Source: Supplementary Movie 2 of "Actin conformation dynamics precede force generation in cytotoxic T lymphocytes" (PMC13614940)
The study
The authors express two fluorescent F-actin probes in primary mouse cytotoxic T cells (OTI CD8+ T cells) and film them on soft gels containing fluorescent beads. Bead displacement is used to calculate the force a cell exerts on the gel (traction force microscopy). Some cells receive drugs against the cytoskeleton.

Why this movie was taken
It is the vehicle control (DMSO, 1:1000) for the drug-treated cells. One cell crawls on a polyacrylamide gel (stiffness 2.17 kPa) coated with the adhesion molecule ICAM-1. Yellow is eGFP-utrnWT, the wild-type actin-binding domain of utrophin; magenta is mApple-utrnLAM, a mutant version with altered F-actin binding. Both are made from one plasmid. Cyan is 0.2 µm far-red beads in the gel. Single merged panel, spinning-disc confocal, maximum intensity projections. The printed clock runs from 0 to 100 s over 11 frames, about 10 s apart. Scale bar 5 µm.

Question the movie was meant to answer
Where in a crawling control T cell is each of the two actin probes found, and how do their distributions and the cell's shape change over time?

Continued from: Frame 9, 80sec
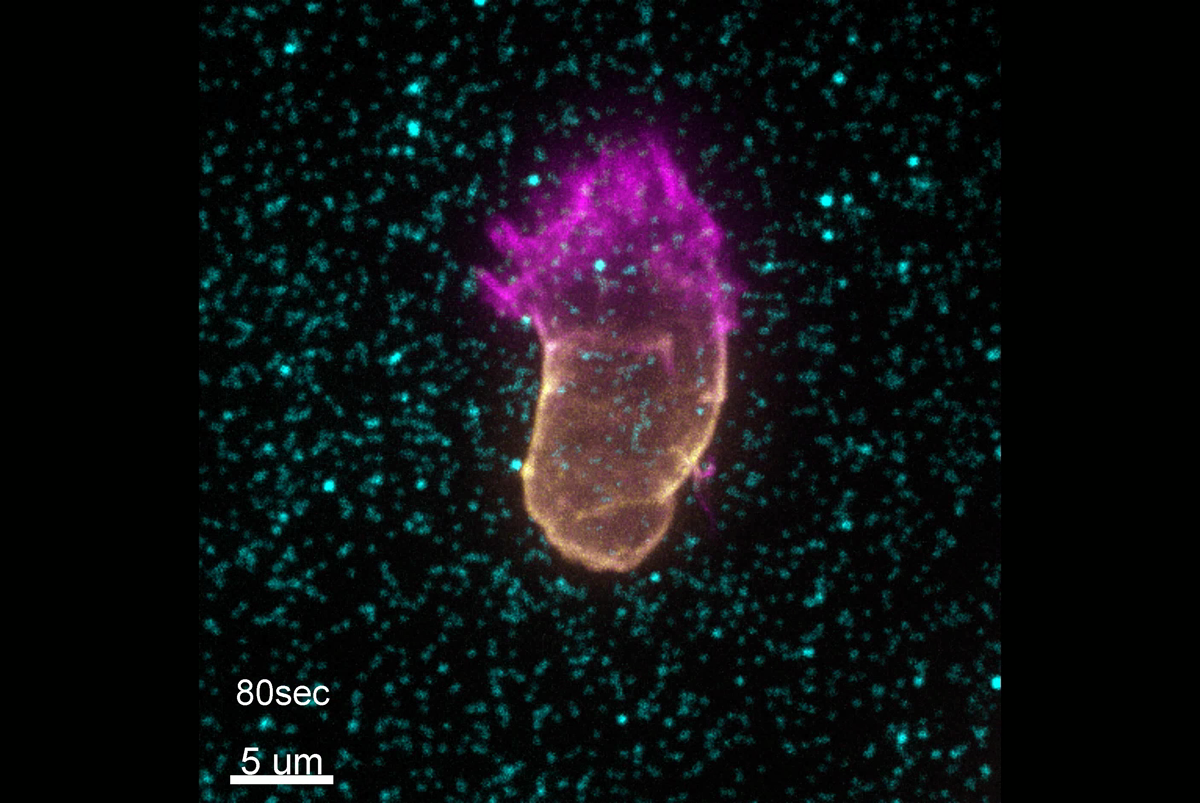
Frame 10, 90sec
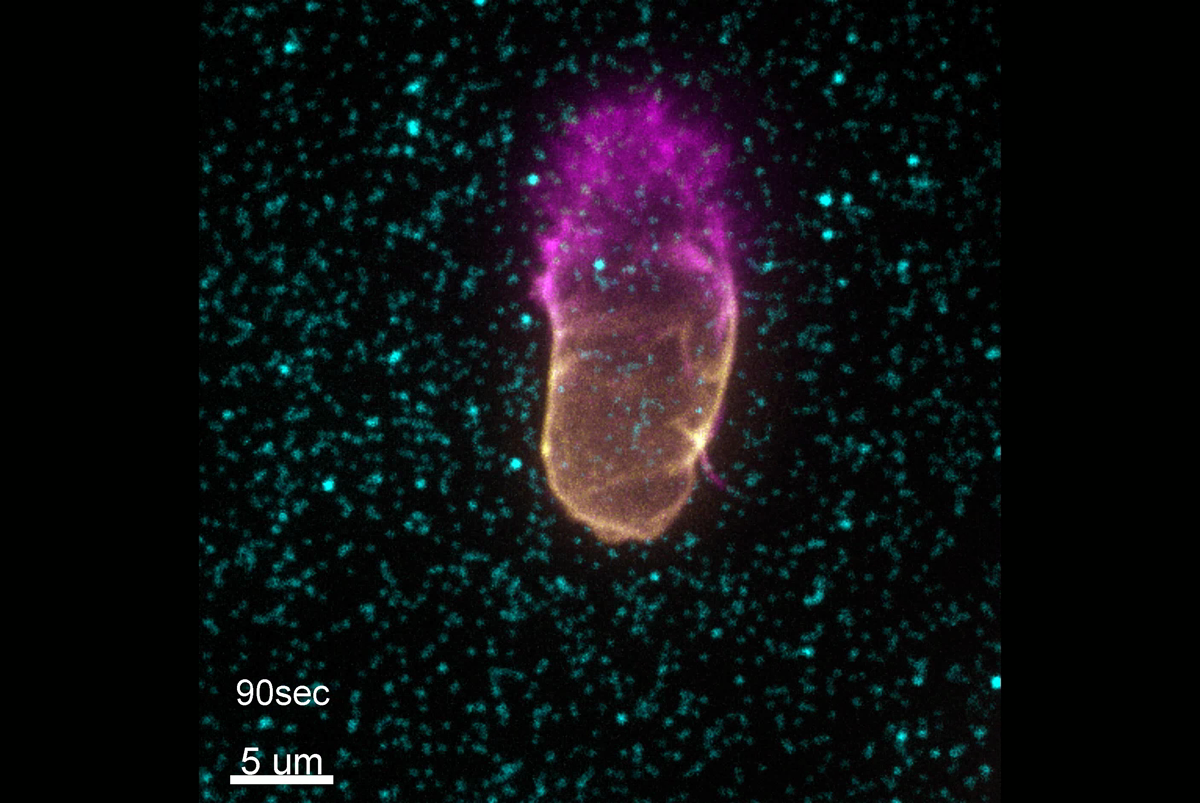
The T cell blunts the tip of its wedge while the front as a whole goes on narrowing. The utrnLAM-rich sheet advances about 2 µm, its ribs giving way to a hazy, mottled, rounded network, but its greatest width falls by about 2 µm to roughly 11.5 µm, so front and body are now nearly the same width. Branched-actin assembly probably stays concentrated in the middle, although a front lifting slightly off the gel would also look hazier.

The narrowing comes mainly from one flank, which withdraws by over 2 µm, drawing its lobe and stub into utrnLAM-rich knobs against the body. On the other, the smooth edge carrying both probes extends forward beside a new utrnLAM ridge, probably a fold. Together these clear the sides as the handover to cortex continues.

The faint retraction strand disappears, leaving a shorter, brighter utrnLAM tail rooted at the neck, which suggests that the distal attachment released and the curl straightened or recoiled. utrnWT brightens at that root while its streak fades across the bulb, so local buckling is possible. The rear advances about 1.5 µm; bright beads stay put, even beside the passing neck.

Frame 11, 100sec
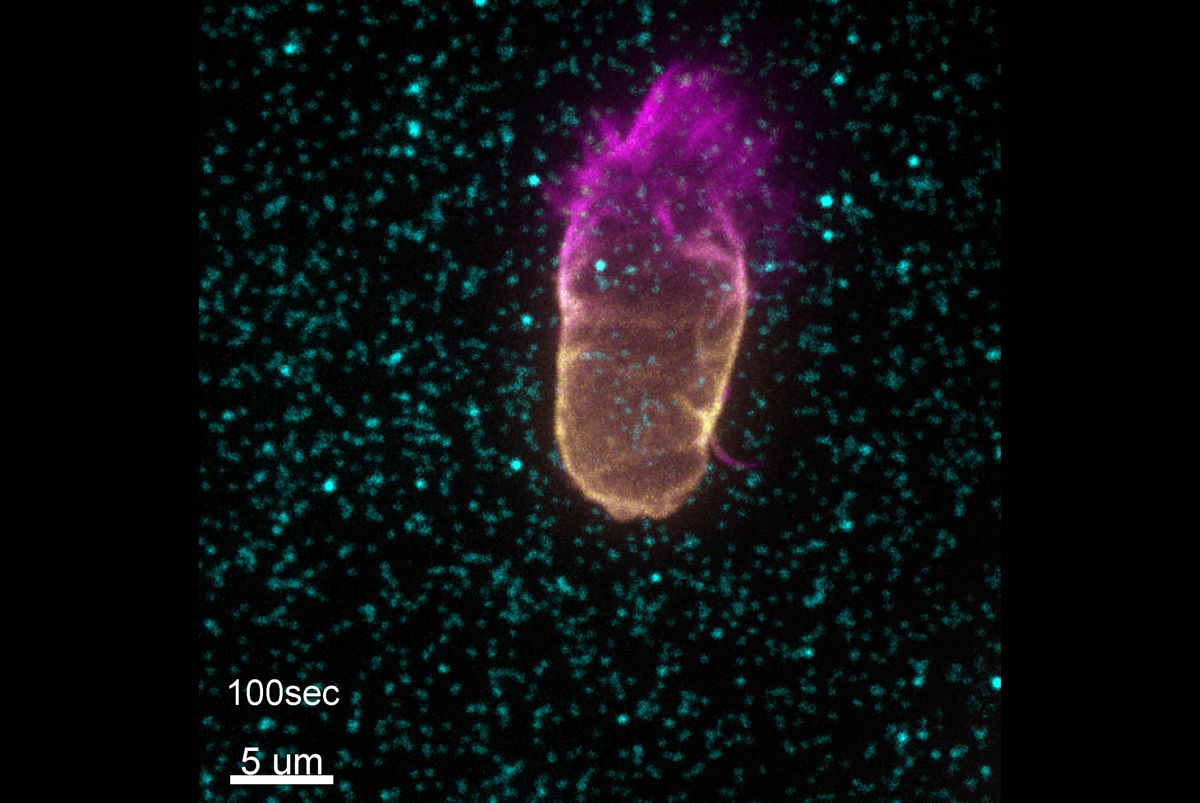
The T cell turns its front toward one flank. On the far side the rounded utrnLAM-rich sheet withdraws by about 2 µm, leaving a bright, straight rib and short spikes, while on the favoured side it spreads by over 1 µm and its tip gains about 1 µm. Branched-actin assembly has probably shifted sideways as the losing margin folds or bundles.

Behind that margin, the utrnLAM-rich knobs are absorbed into a smooth edge carrying both probes, continuing the handover to cortex. The opposite ridge turns more transverse and gains utrnWT while barely moving over the gel, as expected if the cell advances past a fold.

The tail at the neck swings outward with its tip displaced by over 1 µm, supporting release of its attachment. The rear follows by about 1 µm and shifts the same way. Over 100 s it has advanced roughly 14 µm, with the probe separation intact. Relative to distant beads, those beside the cell move less than about 0.05 µm, so the gel is hardly deformed beyond the cell's outline.

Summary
This T cell crawls by continually rebuilding a utrnLAM-rich actin sheet in front while drawing along a smooth cortex richer in utrnWT. T cells usually protrude by Arp2/3-driven branching and contract their rear with myosin II; neither was labelled here. From 0 to 100 s, front and rear each advance about 14 µm (roughly 8 µm/min). Protrusion is uneven: the sheet breaks into lobes at 30 s, refills at 40 s and throws out spikes at 50 s. From 70 s it advances fastest while narrowing, to a wedge at 80 s and to little more than the body's width at 90 s (greatest width about 15.5 to 11.5 µm), then turns sideways at 100 s. The cell lengthens from about 21 to 23 µm between 60 and 90 s. As the body passes, flank protrusions shrink or fold into a smooth edge carrying both probes.

The rear changes more slowly. The bulb marked off by a waist at 0 s becomes narrower and shorter, and by 100 s it nearly merges with the body. Beads beside the cell move less than about 0.05 µm relative to distant ones; under the cell an inward shift of about 0.02 µm cannot be separated from overlapping cell signal.

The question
UtrnLAM is found mainly in the leading sheet, its ribs and spikes, and thin fibres or tails on the flank and near the neck. UtrnWT is scarce there and marks the body cortex, neck and rear. Both overlap along the body, grading from utrnLAM-rich near the sheet to utrnWT-rich behind, clearest at 80 and 100 s. This polarity persists at every time point while the front changes shape repeatedly and the rear bulb flattens into the body. It matches other migrating cells: in neutrophils utrnLAM favours the leading edge more than utrnWT does (PMC7688639).

The movie answers the question clearly by eye for this cell; 0, 30, 50, 80 and 100 s show it best. It answers only partly for amounts, height and filament type, because it is one merged projection, and gives no forces.

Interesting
1. A utrnLAM-rich spike at the neck retracts to a nub by 10 s, turns utrnWT-rich by 20 s and stays so through 80 s. A bar on the opposite flank makes the same change more slowly, between 20 and 60 s. The actin may mature, or cortex may replace it; both probes stay bound to purified actin for only about 1 s on average (PMC7688639), so slow unbinding alone is an unlikely cause. The switch is fairly certain, its cause is not. Measure probe ratios in tracked structures, compare FRAP of both probes, and acutely inhibit Arp2/3 or myosin II.

2. The rear bulb shrinks in outline as its waist fades, yet the whole utrnWT-rich region keeps nearly the same area (about 130 µm²). Its contents, perhaps the nucleus, may move into the body, or the bulb may change height. The outline change is moderately certain; the explanation is a guess. Film volumes with nuclear and myosin labels.

3. A utrnLAM-rich tail beside the utrnWT-rich neck swings outward between 90 and 100 s, so utrnLAM is not strictly a front marker. Another cell of the study, crawling on glass, also trails rear fibres with utrnLAM-rich tips. UtrnLAM may prefer actin in thin protrusions, or utrnWT may bind poorly there. The location is certain; the reason is speculative. Swap the fluorophores, add a membrane marker, and cut tails by laser to test attachment and tension.

